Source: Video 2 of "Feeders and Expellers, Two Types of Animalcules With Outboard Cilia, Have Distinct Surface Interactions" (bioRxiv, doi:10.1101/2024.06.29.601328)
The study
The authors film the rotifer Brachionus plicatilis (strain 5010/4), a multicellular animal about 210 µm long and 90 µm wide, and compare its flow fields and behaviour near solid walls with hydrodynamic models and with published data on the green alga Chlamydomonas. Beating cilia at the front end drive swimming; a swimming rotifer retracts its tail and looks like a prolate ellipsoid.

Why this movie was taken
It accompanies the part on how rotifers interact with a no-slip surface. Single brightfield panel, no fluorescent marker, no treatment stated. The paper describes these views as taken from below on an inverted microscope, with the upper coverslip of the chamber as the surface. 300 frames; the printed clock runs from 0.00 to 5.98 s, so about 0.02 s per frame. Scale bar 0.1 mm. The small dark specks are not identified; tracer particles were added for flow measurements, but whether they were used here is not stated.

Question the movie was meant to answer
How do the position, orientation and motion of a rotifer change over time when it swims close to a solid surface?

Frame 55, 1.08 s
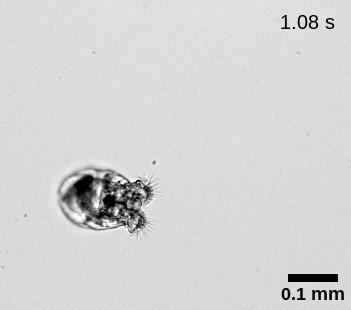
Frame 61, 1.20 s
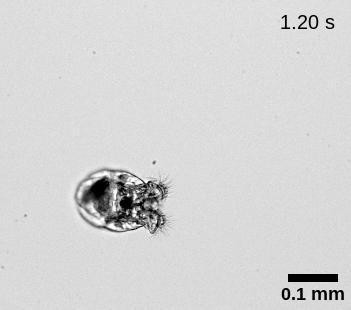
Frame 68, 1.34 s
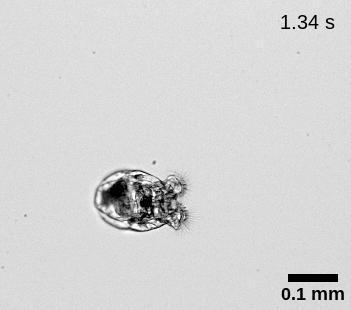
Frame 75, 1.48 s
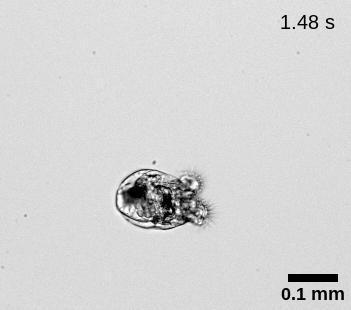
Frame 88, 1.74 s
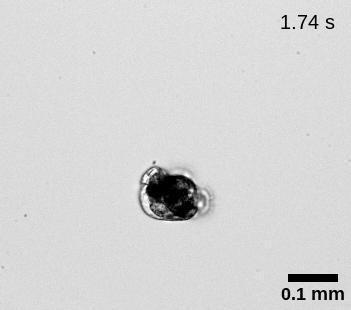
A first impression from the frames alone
The turn may begin a sizeable fraction of a body length from where the corona ends up. Seen: within about 0.3 s the projection collapses from both ends, the rear moving inward and the lobes drawing back, while the body centre hardly moves in the image plane and the rear lorica stays sharp. Inference: a body rotating about its middle with its rear held near the focal plane must move its centre in depth by roughly half a body length, about 0.1 mm, which needs about the cruising speed. Forward swimming may therefore have continued along a tightly curved path. If so, the corona was well short of its final depth when the turn began, making ciliary contact a less obvious trigger. The average turn, near 300 degrees per second, is several times the later spin. It is also faster than swimming speed divided by half a body length, which seems quick for passive reorientation by a distant wall.

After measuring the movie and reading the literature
Rotifer halts, then pivots upright at glass
In one close-up event a swimming rotifer lost its forward motion in the image within about 40 milliseconds and then swung upright about its middle in about 0.3 second; at coarser time resolution only 7 of 23 other attachments clearly fit this halt-first order, and its cause was not tested.

First, what cannot be tested: the glass is not visible, corona height is not measured, and 50 frames/s barely samples a 20-30 Hz ciliary beat. What triggers the turn is therefore inference.

A rotifer swims in tilted toward the upper coverslip and within a third of a second is seen end-on and spinning. The first reader proposed that it kept swimming forward along a tight curve, with the corona well short of the glass. In this single event, part of that survives.

Seen: silhouette length falls from 103 to 67 px in frames 79-94 from both ends, and the midpoint holds along the heading. Extended lobes slide behind the body and the interior darkens, so this is chiefly rotation. Missed before: forward steps of the mid-body drop from 2.4 to 0.5 px and then slightly backward, with a fitted break at frame 78.9 +/- 0.2. Steady thrust along a curve would give 23-28 px of advance; about none occurred. Against a clean halt, speed had eased and the front was moving sideways from about frame 71, and some 8 um of sideways drift followed.

The depth argument weakens. Corona and rear came into focus in turn over the previous 0.7 s, so the body was already tilted, by 15-30 degrees from length or 38 by the paper's label on what looks like this animal. The corona then rises 40-78 um if rotation is about the centre, so it probably was short of its final depth, but cilia of about 50 um on a rolled head could already touch. Contact is not made less likely, nor shown.

Turn rate averages 230-290 degrees per second, about 200 if it began at 38. The paper's dipole in a point-swimmer estimate matches this at 20-25 degrees with the corona grazing the glass, but slows to 79 at 45 degrees and 23 at 70; 25 to 80 degrees needs 1.4 s, and no in-plane slowing is predicted. Far-field flow alone therefore looks insufficient late in the turn; near-field flow is not excluded.

Repetition is mixed. In Video 3, 7 of 23 attachments were still fast and elongated before the arrested step; 7 of 23 had mostly foreshortened first and 11 of 23 had already slowed (six picked events viewed). Free swimming in Video 1 is steady.

Best reading: arrest then pivot within ciliary reach of the glass (about 50%), with near-field flow, an active switch and far-field flow as live rivals. The source reports rapid snapping, with Fig. 2d at 0.4 s steps. Wall-stalled cilia and contact reactions are known in ciliates. Fast side-view imaging would decide.

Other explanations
1. Far-field puller flow alone (the paper's account): about 15%. FOR, from my own numbers: with the corona axis grazing the glass the paper's dipole gives 412 deg/s at 20 deg and 264 deg/s at 25 deg, as fast as seen at onset; 7 of 23 Video 3 events are gradual. AGAINST: the rate falls to 79 deg/s at 45 deg and 23 at 70 deg, so 25 to 80 deg takes 1.4 s and 44 to 69 deg 0.58 s, against about 0.26 and 0.08 s observed; the model also shows no in-plane slowing (390-445 um/s at contact). Limits: shape factor 0.6 used (the paper's 0.9 would add at most about 20%), rotlet omitted (Fe about 0.06), and point dipoles are unreliable this close.
2. Near-field or lubrication flow without touch: about 15%; not separable from contact here.
3. Active switch of ciliary beat before contact: about 15%. For: step-like halt, nervous system, the paper allows a tactic response. Against: none directly; beat not resolved, spontaneous arrest away from walls not measured beyond about 0.3 s of Video 1.
4. Head retraction or contraction as main cause: under 5%. Lobes stay extended to about frame 90, interior darkens from 127 to 79, final shape spins end-on. Neck bending may add.
5. Splice or dropped frames: under 2%.
6. First reader's curved swim at cruising thrust: about 3%.

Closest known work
NEAREST: source preprint 10.1101/2024.06.29.601328 (opened) - same event and the rapid turn to upright. Left as new: the abrupt forward halt, the pivot about the projected middle, and the comparison of the turn rate with the paper's own dipole; one event, plus 7 of 23 coarse ones.
PMC6284593 (passages read): cilia touching a wall almost stop in Paramecium/Tetrahymena, giving asymmetric thrust and nose-down torque; some simulated swimmers end vertical and stopped. Differs: single cells, cilia all over, real cells slide.
PMC10206458 (passages read): Paramecium at pillars; contact reactions immediate (within 0.04 s) or delayed about 0.15 s. Differs: backward swimming, not attachment.
PMC10300678 and PMC3794946: abstracts only (squirmers near walls; Tetrahymena at the water-air interface).
PMC5879680: not in the open collection, not read. Chlamydomonas contact scattering known here only through the source paper. No search result addressed how Brachionus turns onto a surface.

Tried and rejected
Could not be run: wall location, corona height, ciliary beat, flow during the turn. Video 1 blob segmentation failed because of tracers (jumps to 32 px), replaced by patch tracking. That gives about 0.70 mm/s from the printed bar and clock against the paper's 0.38 mm/s; unresolved, so Video 1 is used only for steadiness. A first Video 3 event finder gave 17 events; the stricter one gave 23 with scored timing. Front-edge sharpness rejected as a depth gauge after frame 86, when lorica replaces the corona there. Head retraction and dropped frames rejected as main cause. The 'rear held in focus' argument rejected as unsafe because the sharp section may shift along the body. My earlier wording that the animal loses all sideways motion was too strong: about 8 um of sideways drift remains.

